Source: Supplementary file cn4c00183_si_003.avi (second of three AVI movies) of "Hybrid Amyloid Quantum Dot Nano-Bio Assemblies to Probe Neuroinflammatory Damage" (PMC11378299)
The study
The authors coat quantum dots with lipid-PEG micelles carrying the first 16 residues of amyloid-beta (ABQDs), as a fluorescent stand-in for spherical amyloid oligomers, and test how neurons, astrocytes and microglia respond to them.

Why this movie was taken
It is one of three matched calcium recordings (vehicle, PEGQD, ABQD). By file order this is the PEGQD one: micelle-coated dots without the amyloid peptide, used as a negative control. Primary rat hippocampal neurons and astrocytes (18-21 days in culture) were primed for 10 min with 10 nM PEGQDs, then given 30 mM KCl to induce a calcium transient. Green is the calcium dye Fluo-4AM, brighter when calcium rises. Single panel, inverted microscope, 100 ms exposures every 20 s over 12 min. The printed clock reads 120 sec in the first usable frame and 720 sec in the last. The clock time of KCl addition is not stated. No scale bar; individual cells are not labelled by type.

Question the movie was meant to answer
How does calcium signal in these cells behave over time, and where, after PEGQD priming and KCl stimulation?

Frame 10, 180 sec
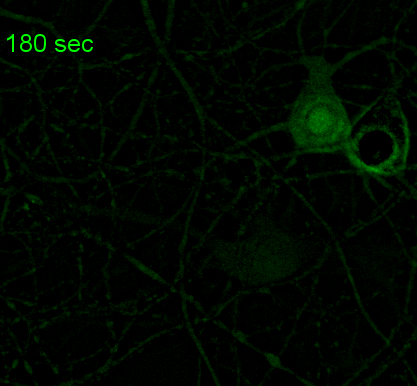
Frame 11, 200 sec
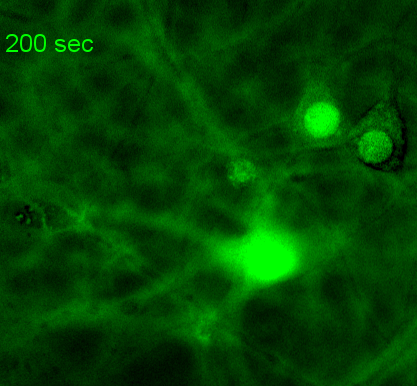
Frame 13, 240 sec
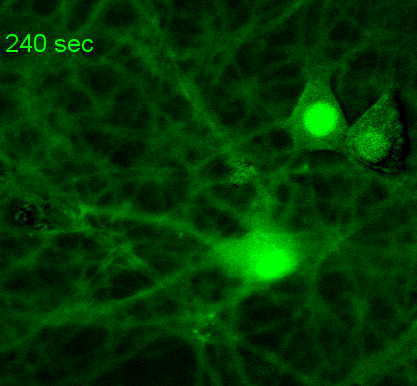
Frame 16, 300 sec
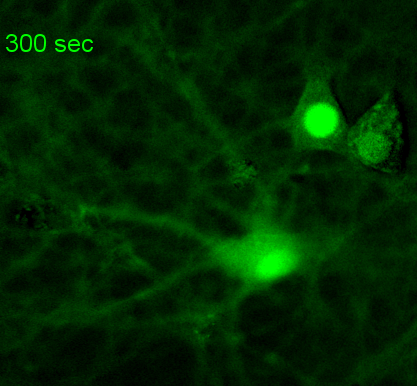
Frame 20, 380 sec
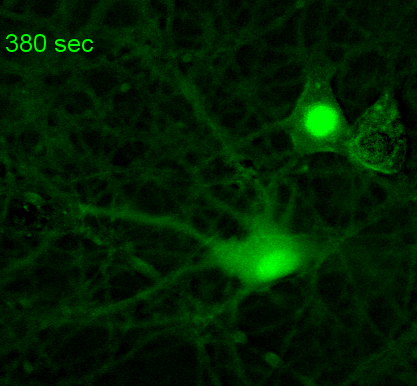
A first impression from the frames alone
Two neurons lose nuclear signal at different times while their cytoplasm holds or brightens. Seen: after the surge both nuclei outshine their cytoplasm. The neighbour's nucleus is dark in the sharp frame at 340 sec, dark by 420 sec, and from 480 sec stays dark even when focus drifts up to planes where it had filled at 200, 280 and 400 sec. By 560 sec it is a clean black disc inside a bright rim. The upper-left neuron's nucleus starts to dim at 560 sec, and by 720 sec it blends with a brightening cytoplasm in nearly fixed focus. Established: calcium equilibrates across the nuclear envelope within seconds in hippocampal neurons, so minutes of opposite change are hard to explain by free calcium. Inference: dye or dye-binding sites are moving out of the nucleoplasm into cytoplasm or organelles, the nucleus is changing volume or height under sustained potassium, or cytoplasmic organelles are loading calcium. The stagger suggests one process that each cell enters at its own time. If so, Fluo-4 nuclear signal cannot be read as nuclear calcium late in such recordings.

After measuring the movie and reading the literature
Dark nuclei: mostly focus shifts plus fading signal
The nucleus that seems to turn black after potassium does so largely because focus moves and an averaged starting image was subtracted, and it showed the same black disc before the potassium response; a slower nuclear decline with a small cytoplasmic rise remains, cause untested.

Limits first. Unsubtracted images and z-stacks are unavailable, so mechanism is untested, and one test went against a pure focus account.

Two adjoining neurons light up after potassium, nuclei brightest. Later the right-hand nucleus becomes a black disc in a bright rim, and the left dims into its cytoplasm. The pixels show this sequence. They do not show two nuclei losing signal one after the other.

The main evidence precedes the response. At 180 s the right nucleus is already a black disc (1.7; rim 74), and 20 s earlier it was bright (60) with a dark rim (3.5). This happens in 1 of 3 neurons; the left stays bright. After potassium, the flips continue within single 20 s intervals. All 13 large nuclear steps afterwards, and all 5 before, oppose the sharpness of distant neurites. The final state arrives in one focus step, which also produces the left nucleus's supposed onset; it had been saturated.

The supplement supplies a mechanism: widefield images with the average of the first ten frames subtracted. Zero means 'no brighter than the reference', not 'empty'. With focus on the neurites, the taller nucleus blurs below a reference that included in-focus nuclear frames, while basal cytoplasm sharpens (inference). As calcium decays, the weaker right response falls below zero first, giving a false stagger (inference).

Something remains. Frames 20 and 25 match best in the neurites, yet the right nucleus falls 55 to 28 and its rim rises 78 to 91, opposite to what the slight extra blur predicts. The first reader's remark about 480-540 s therefore stands. From 560 to 720 s, focus constant, the left core loses 12% and the outer cell gains 12%, total unchanged, with 8 of 8 surrounding sectors up; the right cell is mixed. The third neuron keeps a steady ratio. Calcium decay could explain the nuclear fall; the small rim rise could be shape change, dye movement or organelle loading. In si_004, 1 of 4 somata looks similar, and there sharpness does not account for it; si_002 is too saturated.

The paper prints the dark disc in Fig. 4b without comment in the passages read, and labels this field 'Media', against the supplement order. The nearest paper opened, PMC1950097, finds rapid equilibration of nuclear and cytosolic calcium with Fluo-4; axial motion is a known source of false signals (PMC7318612).

Verdict: the striking black disc is mainly focus plus subtraction on a fading signal. A small slow residual, in at most 2 of 3 neurons, is left for unsubtracted stacks to settle.

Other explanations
(a) Local change in cell or nuclear height or shape after KCl: about 10% as main cause, and the likeliest single source of the residual (about 50% of it). For: in the left cell the slow pattern resembles the focus-step pattern (r=0.65) while neurites do not (r=-0.21). Against: right cell r=0.15 (nucleus clipped); no z data. 
(b) Dye or dye-binding sites leaving the nucleus: about 6%. For: left-cell total conserved while core loses 12% and outer cell gains 12%; slow opposite change at best-matched focus. Against: cannot explain 20 s reversals or the pre-KCl disc; the focus step also conserves the total within 1.5%, so that test does not discriminate. 
(c) Cytoplasmic organelles loading calcium or dye: about 5%. For: left rim up in 8 of 8 sectors. Against: right upper cytoplasm falls. 
(d) Free calcium differing between nucleus and cytoplasm: about 4%. Against: fast equilibration in hippocampal neurons (PMC1950097). 
(e) Bleaching alone: cannot brighten a rim. 
(f) Sideways drift alone: neurite shifts below 1 pixel in sharp frames; adds edge residues only.

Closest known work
Nearest: PMC1950097 (opened): Fluo-4 confocal imaging in hippocampal neurons; calcium crosses the nuclear envelope freely and decays alike on both sides. Same dye and cell type; optically sectioned, and no late divergence. 
PMC7318612 (opened): axial motion of a few microns changes indicator intensity and needs z correction. Same kind of artefact; two-photon, synapses. 
PMC9795003 (opened): Fura-2 ratio imaging with high K+ in cultured rat hippocampal neurons; nuclear resting calcium lower and nuclear rise delayed. No nuclear blackout. 
PMC6062868 (opened): 90 mM K+ clusters chromatin within 30 s, stacks ER and swells mitochondria, by EM. Could bear on the residual; no dye measured. 
PMC10497821, PMC3403568 (openings only): activity alters nuclear folding. 
Left as new: only the small slow nucleus-to-periphery shift at fixed focus, in 1 of 3 neurons clearly and 1 ambiguously.

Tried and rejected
Region placement: moving the right nuclear disc 3 pixels each way leaves the sequence unchanged. Sideways drift as sole cause: neurite shifts below 1 pixel in sharp frames. Global focus as sole cause: fails at best-matched focus and in the slow neurite pattern (r=-0.21). Lower neuron as a repeat: constant N/C. Constant total as proof of dye movement: a focus step conserves it too. Corner cell of si_004 as independent proof: displaced-edge residues from frame 11. Pre-KCl rim against sharpness is weak by itself (same direction in 5 of 9 steps). The sharpness index is normalised by mean brightness, so it also rises as calcium falls. Seven literature searches returned no report of this nuclear loss.

